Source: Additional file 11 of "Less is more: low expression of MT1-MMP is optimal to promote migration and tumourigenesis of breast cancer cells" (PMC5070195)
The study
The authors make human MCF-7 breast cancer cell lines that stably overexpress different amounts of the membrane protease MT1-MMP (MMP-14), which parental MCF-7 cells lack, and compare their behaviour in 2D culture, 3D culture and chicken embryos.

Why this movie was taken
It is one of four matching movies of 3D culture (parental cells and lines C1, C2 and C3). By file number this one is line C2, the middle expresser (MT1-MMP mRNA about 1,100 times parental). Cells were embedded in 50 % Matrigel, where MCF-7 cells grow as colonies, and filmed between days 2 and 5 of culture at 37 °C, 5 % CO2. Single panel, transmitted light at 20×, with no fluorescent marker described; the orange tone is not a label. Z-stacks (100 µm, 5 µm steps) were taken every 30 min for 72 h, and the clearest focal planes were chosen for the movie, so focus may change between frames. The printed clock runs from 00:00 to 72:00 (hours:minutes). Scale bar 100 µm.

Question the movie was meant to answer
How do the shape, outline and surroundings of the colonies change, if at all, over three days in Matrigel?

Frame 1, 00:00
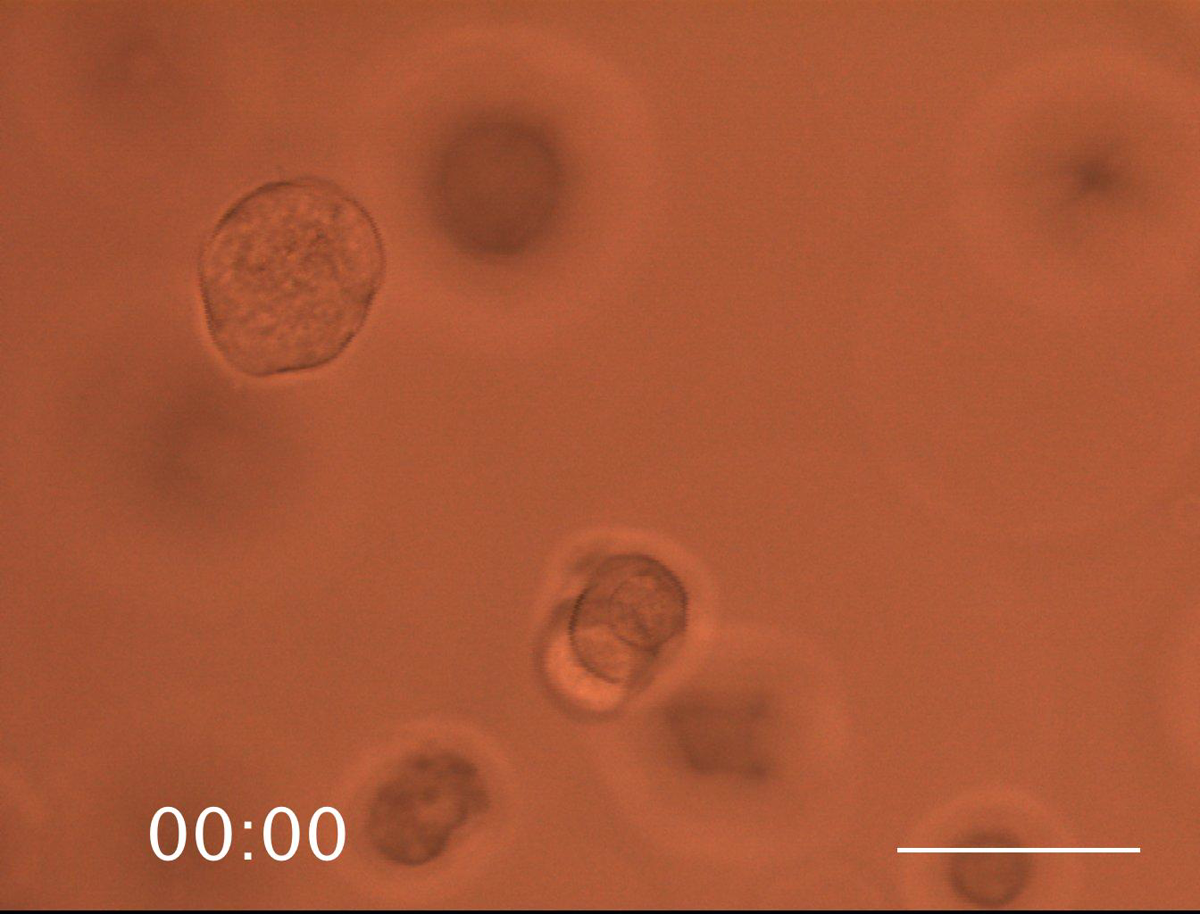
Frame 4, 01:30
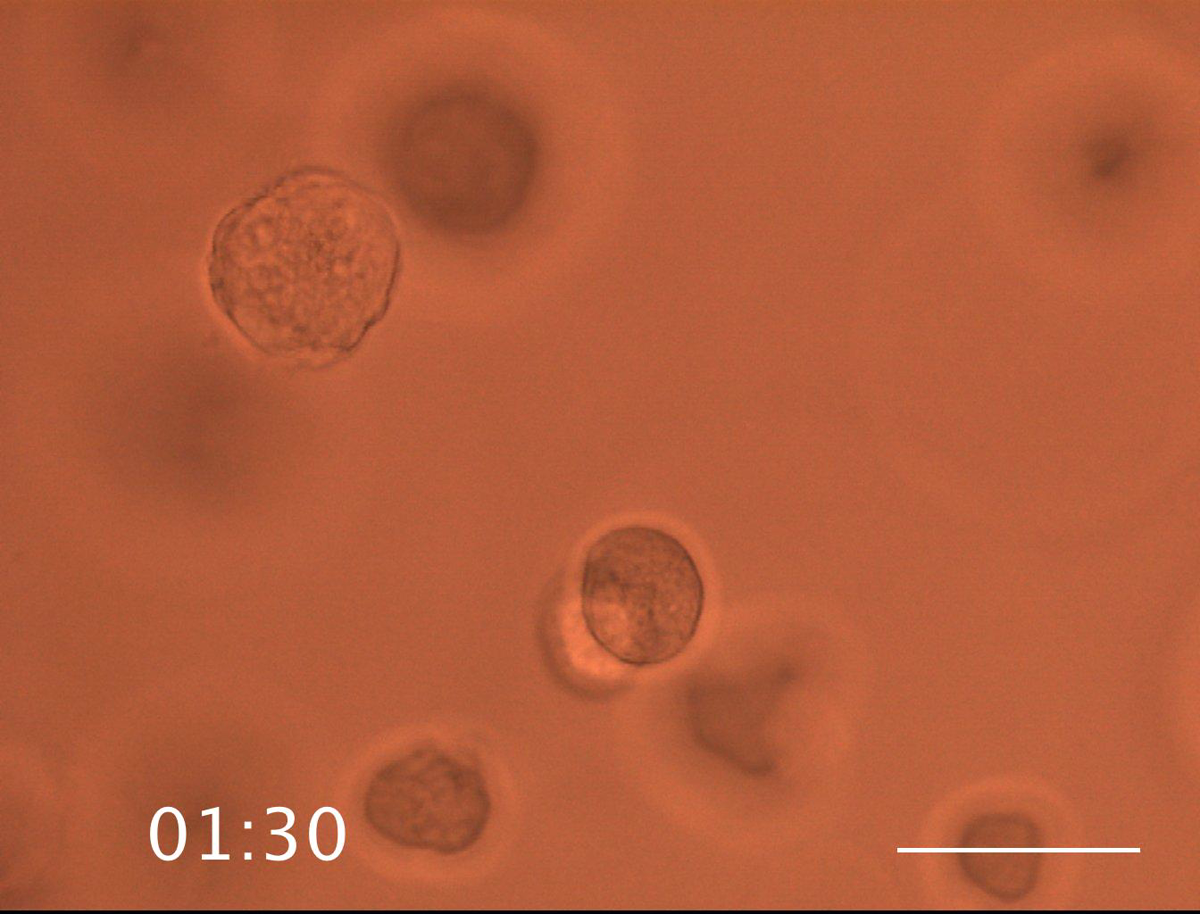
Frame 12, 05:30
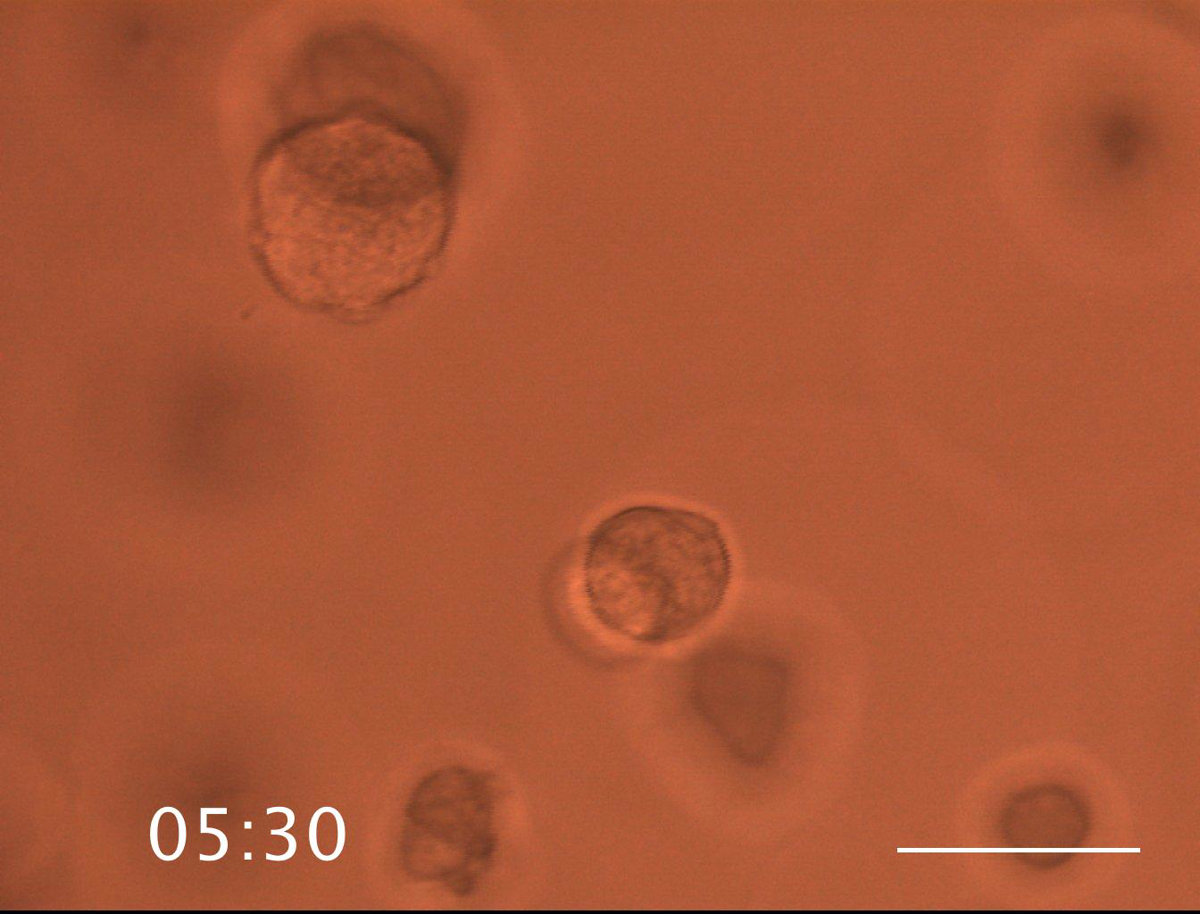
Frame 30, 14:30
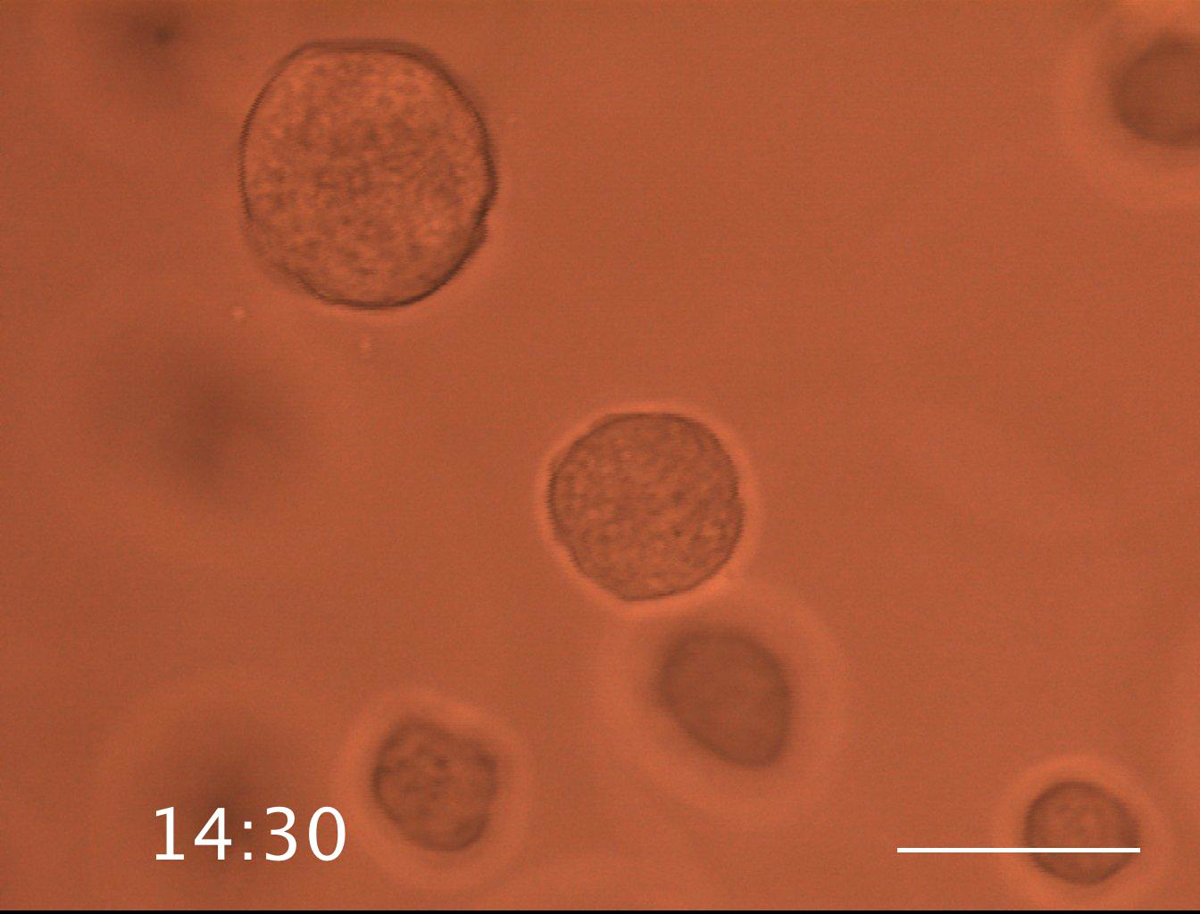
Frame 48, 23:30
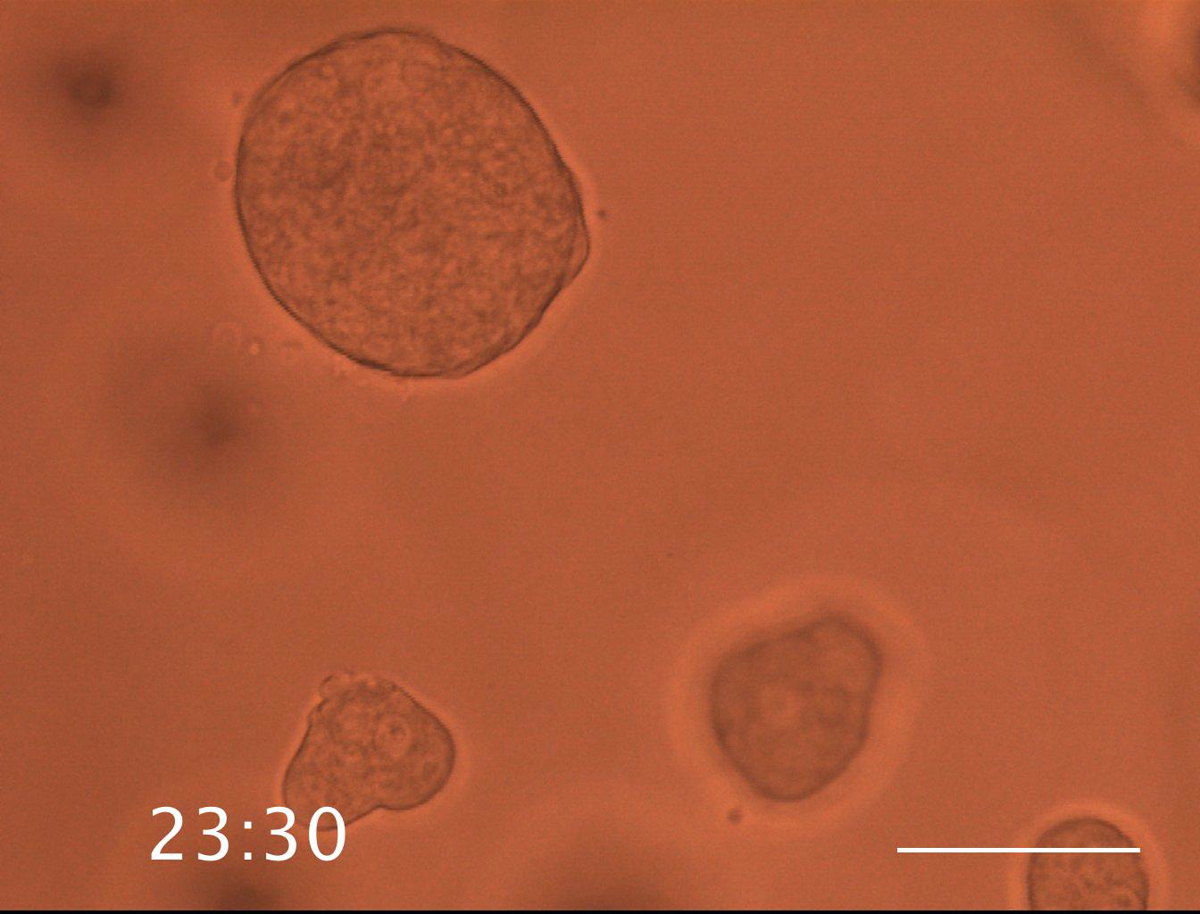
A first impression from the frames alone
One colony grows by serial liquid-like coalescence, in a cell type once scored as non-coalescing. The frames show separate colonies travelling, meeting at a cleft, then sharing a notched and finally smooth outline (by 10:00-14:30, 20:30-23:30, 42:00-45:00 and 51:00-55:30). The small cluster also seems to absorb an overlapping body at 06:00-08:00. The background predicts colonies growing in place, and the earlier work cited in my summary scored MCF-7 as non-coalescing. Raised protease could plausibly clear matrix between colonies, which is inference. C1, C3 and probably one parental pair also fuse, so any effect may be on rate rather than on ability.

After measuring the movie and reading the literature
Breast cancer colonies drift together and fuse
In a gel, one ball of protease-making MCF-7 breast cancer cells took in at least three neighbours, and the joined outline rounded within hours; joining was also seen, less clearly, in cells without the added protease.

The deciding tests, full z-stacks and two-colour mixing, cannot be run on a film of one hand-picked plane per frame. What follows rests on outlines.

Cohesive epithelial clusters can behave like slow drops: they touch, the neck widens, the pair rounds. In line C2 one colony does this with four neighbours at the stated times; three events are fully in view. In all three the aspect ratio falls, 1.76 to 1.02, 2.46 to 1.13 and 2.08 to 1.26, on fitted times of 1.4, 2.1 and 1.7 h. While the third pair was adjacent but unjoined the ratio stayed near 2. Stacked colonies keep their outlines, as they did for five hours before the first event. The results are not perfect: the third body remains oval, and in the only event where areas could be summed the merged body is 10-13 % larger than two added spheres.

Two of two tracked joiners travelled about 70-90 µm in 8-9 h (arithmetic), while a blurred landmark moved about 3 µm. Growth into contact therefore does not suffice. Whether the travel is directed, and what drives it, is untested.

The protease link is weak. The three sister movies also show joining, but unevenly. C3 has one clear case, slower at about 4 h. C1 has one probable case in which the neighbour passes partly behind the host. In the parental film two blurred colonies meet at 17:30-18:30, their boundary fills at 26:30-30:00, and another neighbour joins over the next day. Against this, three better-focused parental colonies never joined. The protease is probably not required; a rate effect cannot be judged from one field per line.

The source paper counts disseminations and protrusions per circular colony and, in the passages and figures examined, does not mention joining, although Fig. S3a prints the enlarging C2 colony. Figs 10 and 14 were not opened.

The nearest work, PMC10483614, documents travel, coalescence and rounding of clusters in Matrigel for six of 30 lines. PMC4366230 states that MCF-7 'did not coalesce'; the C2 film is in tension with that, but C2 is a transfected clone and conditions may differ. What is left is a clear example in an MCF-7-derived line: a new case of a known behaviour, of modest interest. Protease-dead cells at matched density, in full stacks, would decide the rest.

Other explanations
1. Stacked colonies in projection, about 10 % for C2 events 1-3; higher for C1 and the parental pairs. For: event 1 overlapped at different depths for about 5 h; planes are hand-picked. Against: old outlines stayed visible while stacked, then vanished as the outer outline changed; event-2 area is well above the host alone.
2. Contact through growth alone, about 10 %. For: host mask area rises 10,992 to 13,752 µm2, frames 30-38. Against: 2 of 2 tracked joiners travel about 70-90 µm against a nearly fixed landmark. The landmark is a single blurred object.
3. MT1-MMP speeds fusion, about 25 %, untested. For: most events in C2; C2 rounding 1.4-2.1 h against C3 4.0±0.6 h and a parental pair that takes about 10 h from contact to one outline; the 3 better-focused parental colonies stay separate. Against: C3 expresses more than C2 yet is slower; joining occurs in the parental movie. Counts (C2 4-5, C3 1, C1 1, parental 2; one field each) cannot separate line from spacing, size and geometry. MT1-MMP as a requirement is disfavoured, to the extent that the parental events are real (about 70 %).
4. Field drift: rejected for the tracked intervals.

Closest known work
Nearest, PMC10483614 (opened at passages): of 30 lines, six show directional cluster migration and coalescence in Matrigel followed by rounding; other lines mostly merge only when growth brings them into contact, and all are expected to merge at high density. No MCF-7 match in its text. What is left as new: the same behaviour in an MCF-7-derived line, with travel before contact.
PMC4366230 (opened at passages): Matrigel 4D imaging; MCF-7, very weakly tumorigenic, formed probe cells but 'did not coalesce'. In tension with this movie, but C2 is a selected, transfected clone, the parental events here are blurred, and density and stock may differ. Its S1 Table was not opened.
PMC6514079 (opened at passages): chick intestinal organoids travel in Matrigel at 10-20 µm/h, collide and fuse; ROCK inhibition prevents fusion. Same behaviour, different tissue.
PMC5752490 (opened at passages): MCF-7 spheroids translocate in collagen; no fusion passage found.
PMC2897802 (opened at passages): MCF-7 in 3D; no fusion passage found.
PMC5338862 (word search only, no MCF-7 match); PMC6590889 and PMC7387529 (abstracts only): coalescence of MDA-MB-231, and limits of the liquid-drop model.

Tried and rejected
Drift during the tracked intervals and duplicated frames. Pure stacking for C2 events 1-3. MT1-MMP as a requirement, disfavoured rather than excluded. Failed measurement: a parental rounding time; the mask merged the pair with the top-edge colony (aspect ratio 1.8-2.1 throughout), so none is claimed. Failed for event 3: the mask takes in the halo and joins the pair too early, so no area sum is claimed. C3 masks were uneven (solidity 0.83-0.94) and a further colony touches the host near frame 60, so 4.0 h is approximate. C1 was not measured. Negative comparison: an unjoined parental colony kept aspect ratio 1.03-1.22 while area rose smoothly from 3,757 to about 10,500 µm2.

